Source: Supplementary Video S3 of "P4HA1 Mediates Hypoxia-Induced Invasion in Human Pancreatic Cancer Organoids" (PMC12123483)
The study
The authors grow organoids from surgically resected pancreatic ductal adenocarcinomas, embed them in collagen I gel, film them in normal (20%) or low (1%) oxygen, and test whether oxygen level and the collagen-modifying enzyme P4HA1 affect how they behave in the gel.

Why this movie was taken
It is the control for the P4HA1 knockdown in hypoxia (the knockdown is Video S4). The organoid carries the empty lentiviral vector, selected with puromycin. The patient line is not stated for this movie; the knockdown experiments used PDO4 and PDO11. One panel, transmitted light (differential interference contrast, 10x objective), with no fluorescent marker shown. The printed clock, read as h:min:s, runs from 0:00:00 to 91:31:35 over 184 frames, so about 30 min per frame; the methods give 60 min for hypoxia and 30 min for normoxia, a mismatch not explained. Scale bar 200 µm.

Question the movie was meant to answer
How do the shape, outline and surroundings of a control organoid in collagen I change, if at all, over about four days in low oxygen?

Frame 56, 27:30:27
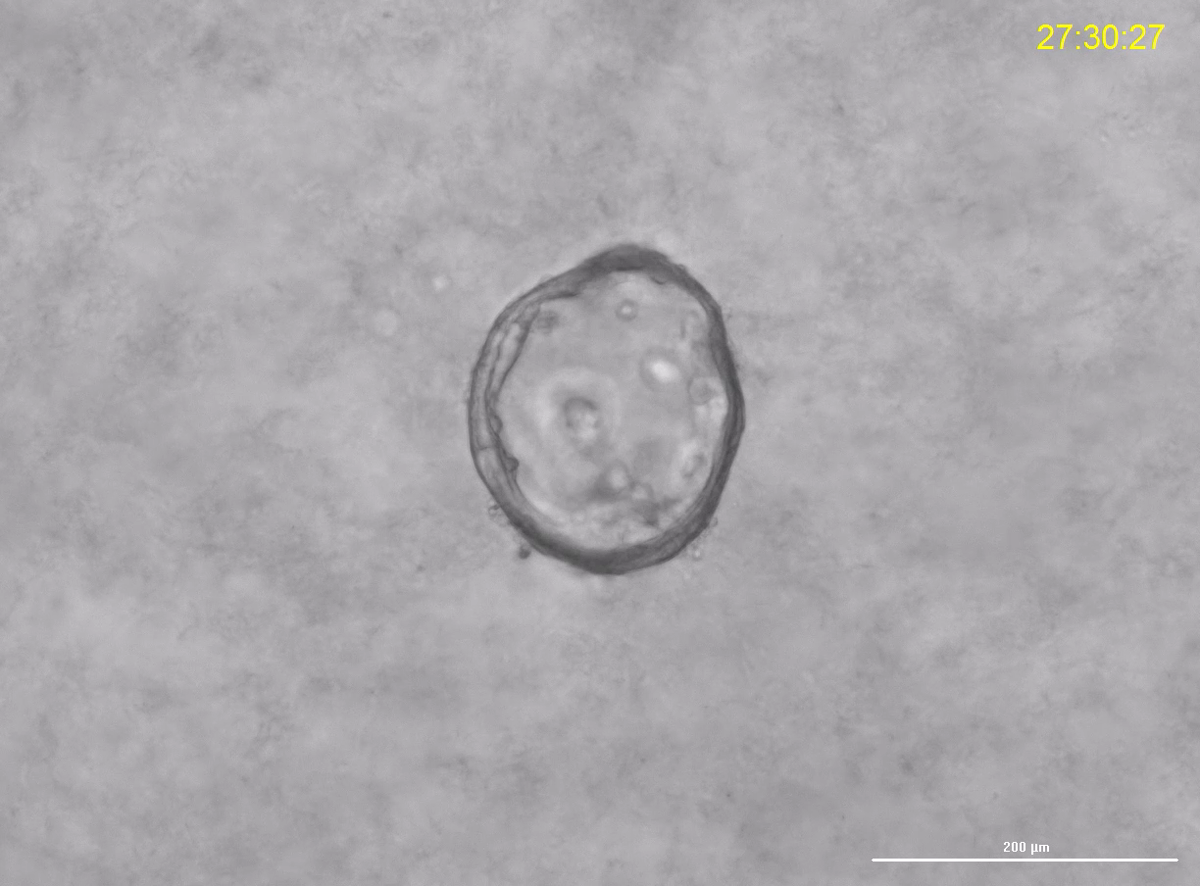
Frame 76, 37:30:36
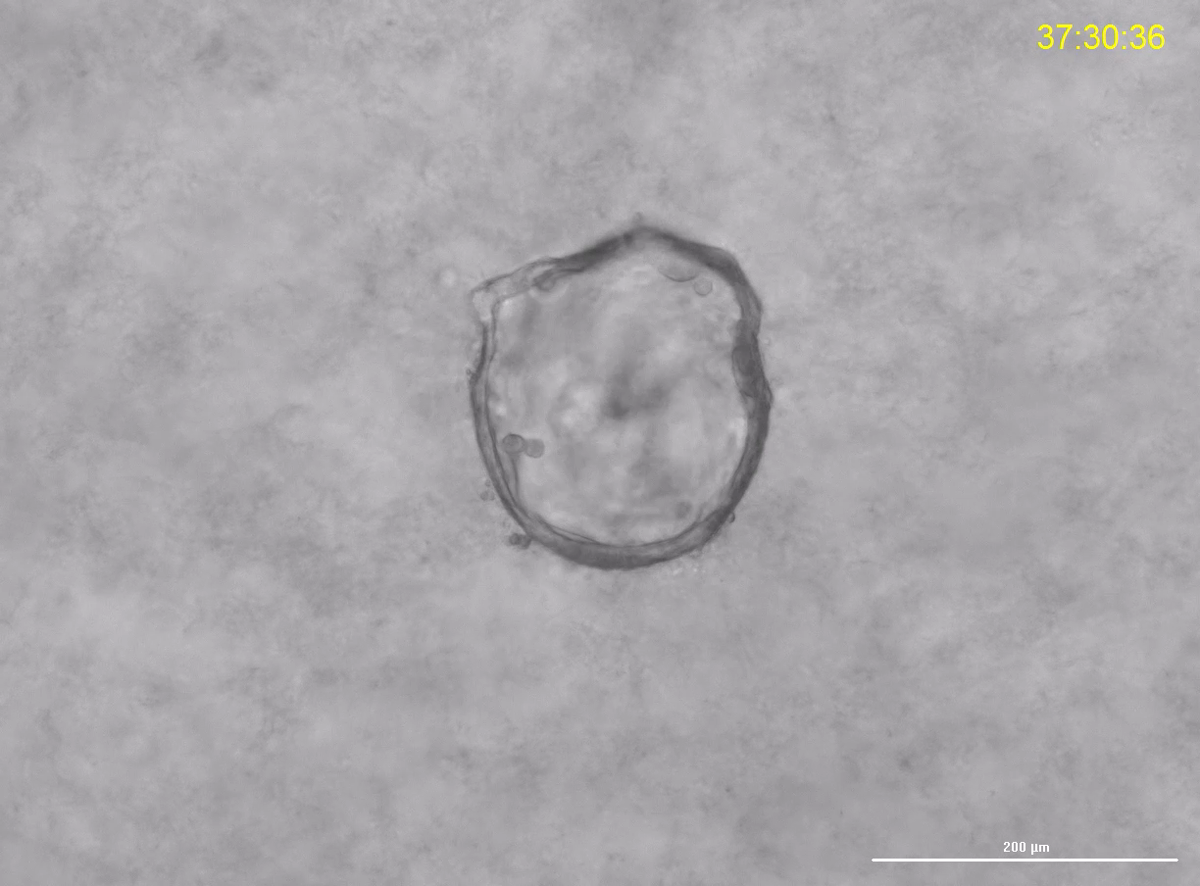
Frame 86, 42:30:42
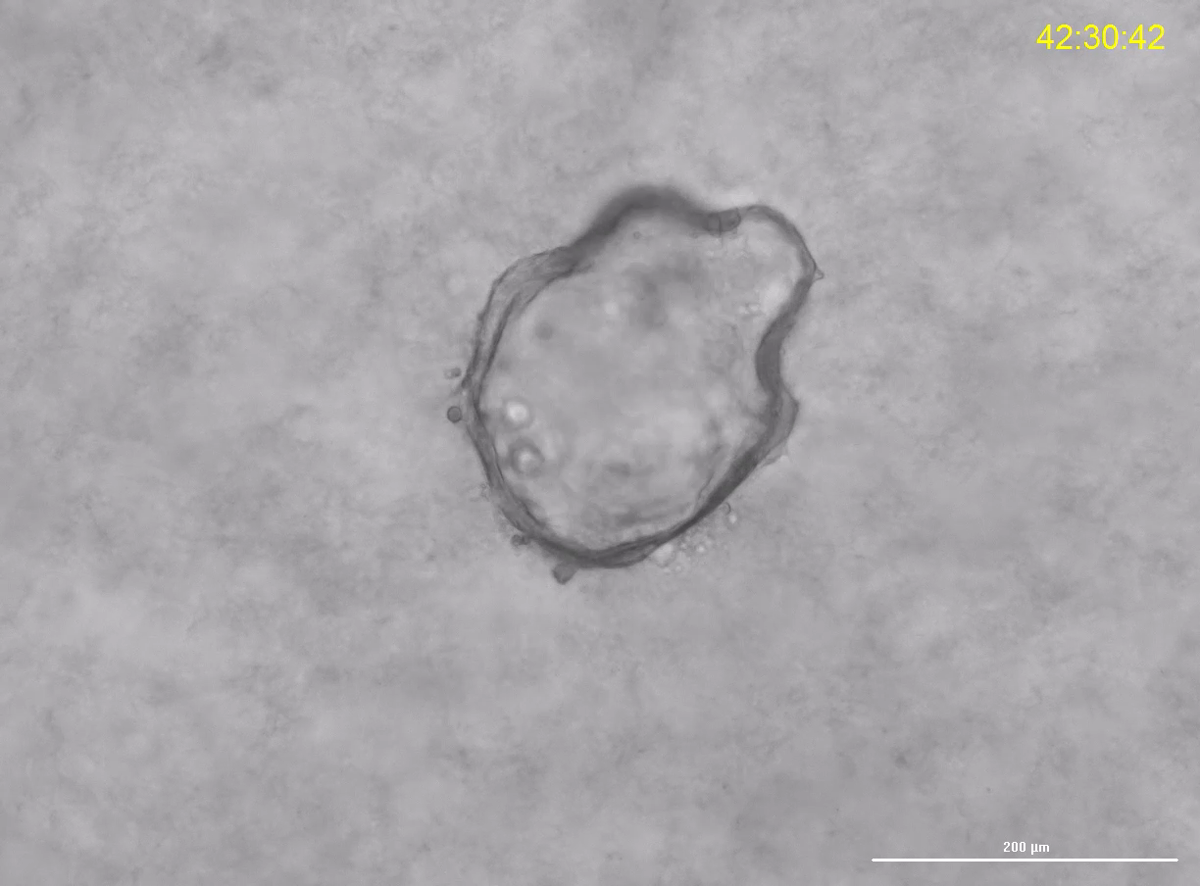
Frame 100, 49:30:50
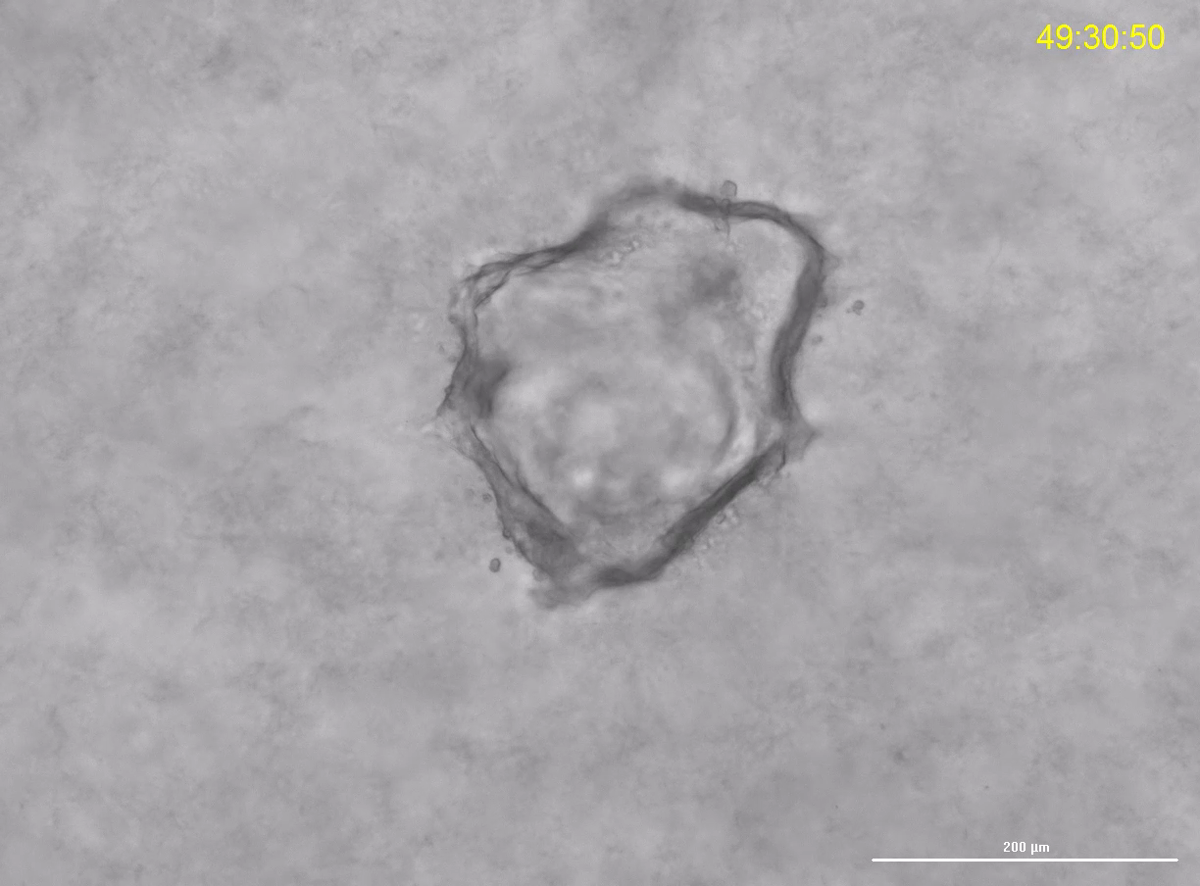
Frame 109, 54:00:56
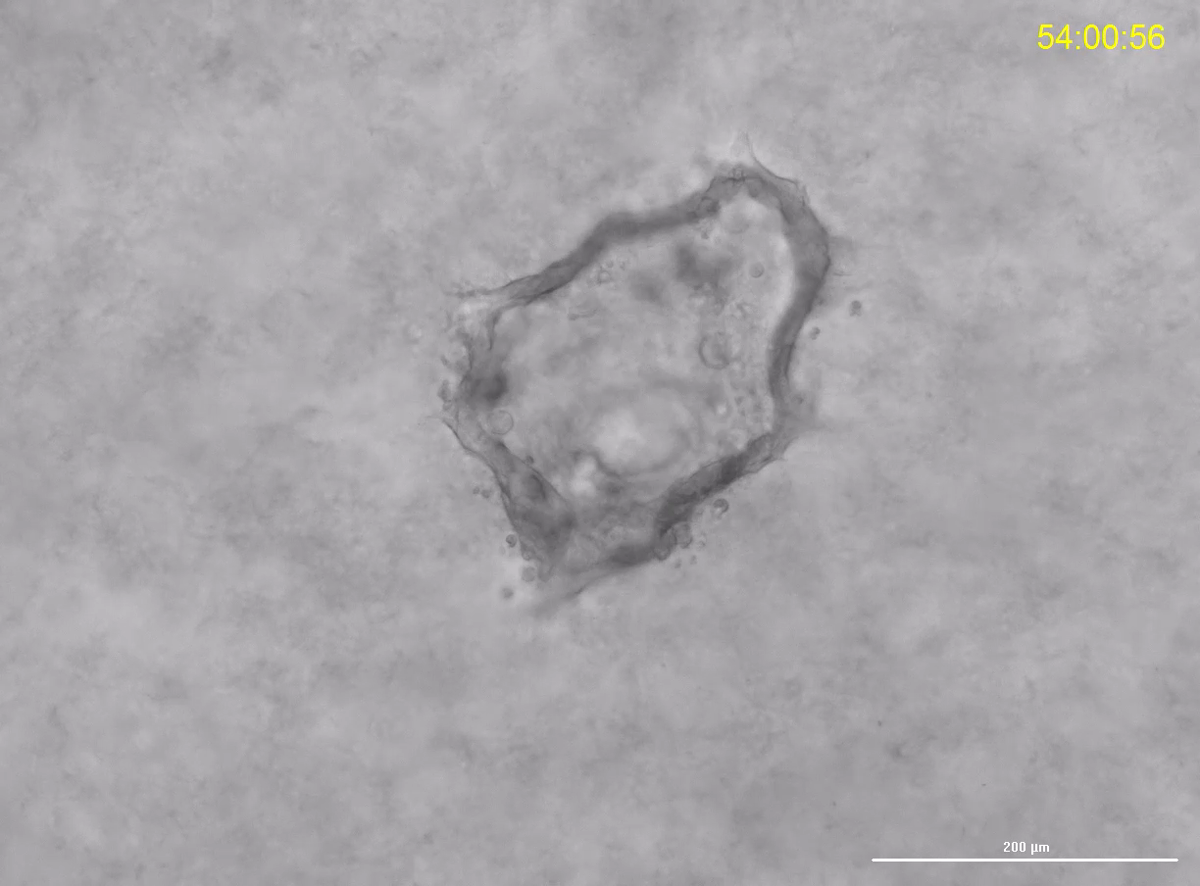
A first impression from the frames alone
The gel moves inward at a roughly steady rate while the organoid expands, whatever the number of visible processes. From the notes' texture measurements: about 2 µm by 27:30, then steps that work out near 0.3-0.7 µm/h in every interval, fastest around 37:30-42:30 and perhaps slowest at the end, reaching about 30 µm. Seen: over the same time the cyst grows greatly and single processes extend and withdraw. Expansion alone should push gel outward. Inference: the load is carried by the wall as a whole, or by permanently rearranged collagen, and not by the conspicuous processes. Contraction of the whole gel, or axial movement, is an alternative to organoid traction.

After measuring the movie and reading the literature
Collagen moves toward a growing tumour cyst
In one movie of one pancreatic tumour organoid, the surrounding collagen moved about 30 µm inward from every side while the organoid's outline area grew nearly fourfold; the movement was negligible for a day, fastest at about 36-52 hours, and slower afterwards.

What cannot be settled here comes first. No file allows relaxation, lysis, cell-free gel or depth to be checked, and I did not time single process withdrawals against gel motion. So which structure pulls, and whether the strain is elastic or permanent, is untested.

What is seen is clear. In this one organoid, 445 patches of gel texture outside 158 µm moved 30 µm inward by 91.5 h, in 8 of 8 octants once drift was removed. A second method gave about 30 µm horizontally and 28 µm vertically, and a synthetic warp was recovered. The outline grew from about 22,000 to 87,000 µm², so the gel came in while the organoid grew.

The rate is not steady. It is 0.03 µm/h for the first day, 0.38 at 25-36 h, 0.54 at 36-52 h, 0.49 at 52-70 h and 0.34 at the end; bootstrap intervals separate peak from end. A long process is out at 7-20 h while the far gel barely moves. The wall is already angular at about 23 h, by eye.

Independence from process number is not established. After 30 h the rate shows no correlation with tips (rho -0.19, p 0.46). Over the whole movie it rises with area (0.52, p 0.006) and, not significantly, with tips (0.32, p 0.11). Both sets are small and trending.

Organoid traction in a fibrous gel explains the pattern best. Displacement is nearly flat with distance, and uniform shrinkage and linear elasticity fit worse; the exponent of about -0.4 lies in the direction published for strain-stiffened collagen. Against a simple picture, the vertical axis rises with distance, the exponent varies between frames, and S5 rises slightly with radius. A share from neighbours or out-of-plane motion remains possible.

Of four other movies tracked, three show clear inward motion with different time courses; the fourth, S6, has no trend until the last frames but ends inward. With one organoid each, nothing follows about P4HA1 or oxygen.

The paper's figures for this experiment, Fig. 4 and Supplementary Fig. S4, and the text read report outlines and percentages, not gel motion. The phenomenon is known from tumour spheroids, and mouse PDAC organoids contract their gels through ROCK and leave plastic cages. What remains new is the delayed, long time course around one expanding hollow human organoid.

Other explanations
Bulk gel shrinkage alone: predicts displacement proportional to distance. For: U/D axis and S5 profiles rise. Against: L/R and diagonal axes fall or stay flat, worse overall fit. About 7% as sole cause; a partial share from neighbouring organoids is possible (r^-2 plus linear fits at 8.6 µm, not better).
Axial movement or focus change: magnification would be proportional to radius and the organoid sits near the image centre, so centring does not exclude it; the flat profile argues against. Out-of-plane motion untested. About 5%.
Tracking or compression artefact: two methods agree and a synthetic warp is recovered; the unwarped null is missing. About 2%.
Permanently rearranged collagen as well as live load: published in mouse PDAC organoids after Triton lysis. Not measured here, since I did not time process withdrawals against gel motion; about 50% as a contributor.
Many small protrusions rather than the wall: about 45%. For: tips and area rise as contraction begins, whole-movie correlations positive. Against: no rate-tip correlation after 30 h, with few points.

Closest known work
Nearest, opened in passages: PMC7192581 (Mark et al., eLife 2020). Same: brightfield time-lapse, radially symmetric and increasing inward collagen motion around tumour spheroids and tumoroids, flattened decay, and the explicit note that growth could push outward but net deformation is inward. Different: 1.2 mg/ml gel, 12-24 h, compact spheroids and tumoroids.
PMC9445099 (opened in passages): mouse PDAC organoids; gel diameter down 19%, prevented by Y-27632; branch extension and retraction; plastic collagen cages persist after lysis. Different: branched, mouse; no far-field rate against process count in the passages read.
PMC7854660 (opened in passages): collagen contracts toward invading spheroids, label-free, 24 h, 6 mg/mL.
PMC8115695 (abstract) and PMC5286371 (abstract): plastic reorganisation by mammary branches; ROCK-driven remodelling by PDAC.
Left as new: only the time course (about a day of delay, then about 66 h of inward motion) around one hollow, expanding human PDAC organoid.

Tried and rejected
First segmentation failed on late frames and printed nothing; replaced. A check's 'lin' residual was a median and is not compared; a check redoes it consistently. Near-wall outward movement before 35 h (3-7 px at 100-190 µm radius) is possible growth push but wall motion contaminates those patches; not claimed. P4HA1 effect from S3 versus S4 (30 vs 9.4 µm) not claimed: one organoid each, different size. S5/S6 have no detected scale bar and stay in pixels. Earlier wording that S6 is a negative control, that no rebound follows process withdrawal, and that the pull switches on with wall angularity was stronger than the measurements and is withdrawn: S6 ends inward, rebounds were not tested, and small backward steps do occur (down to -0.31 µm per frame).

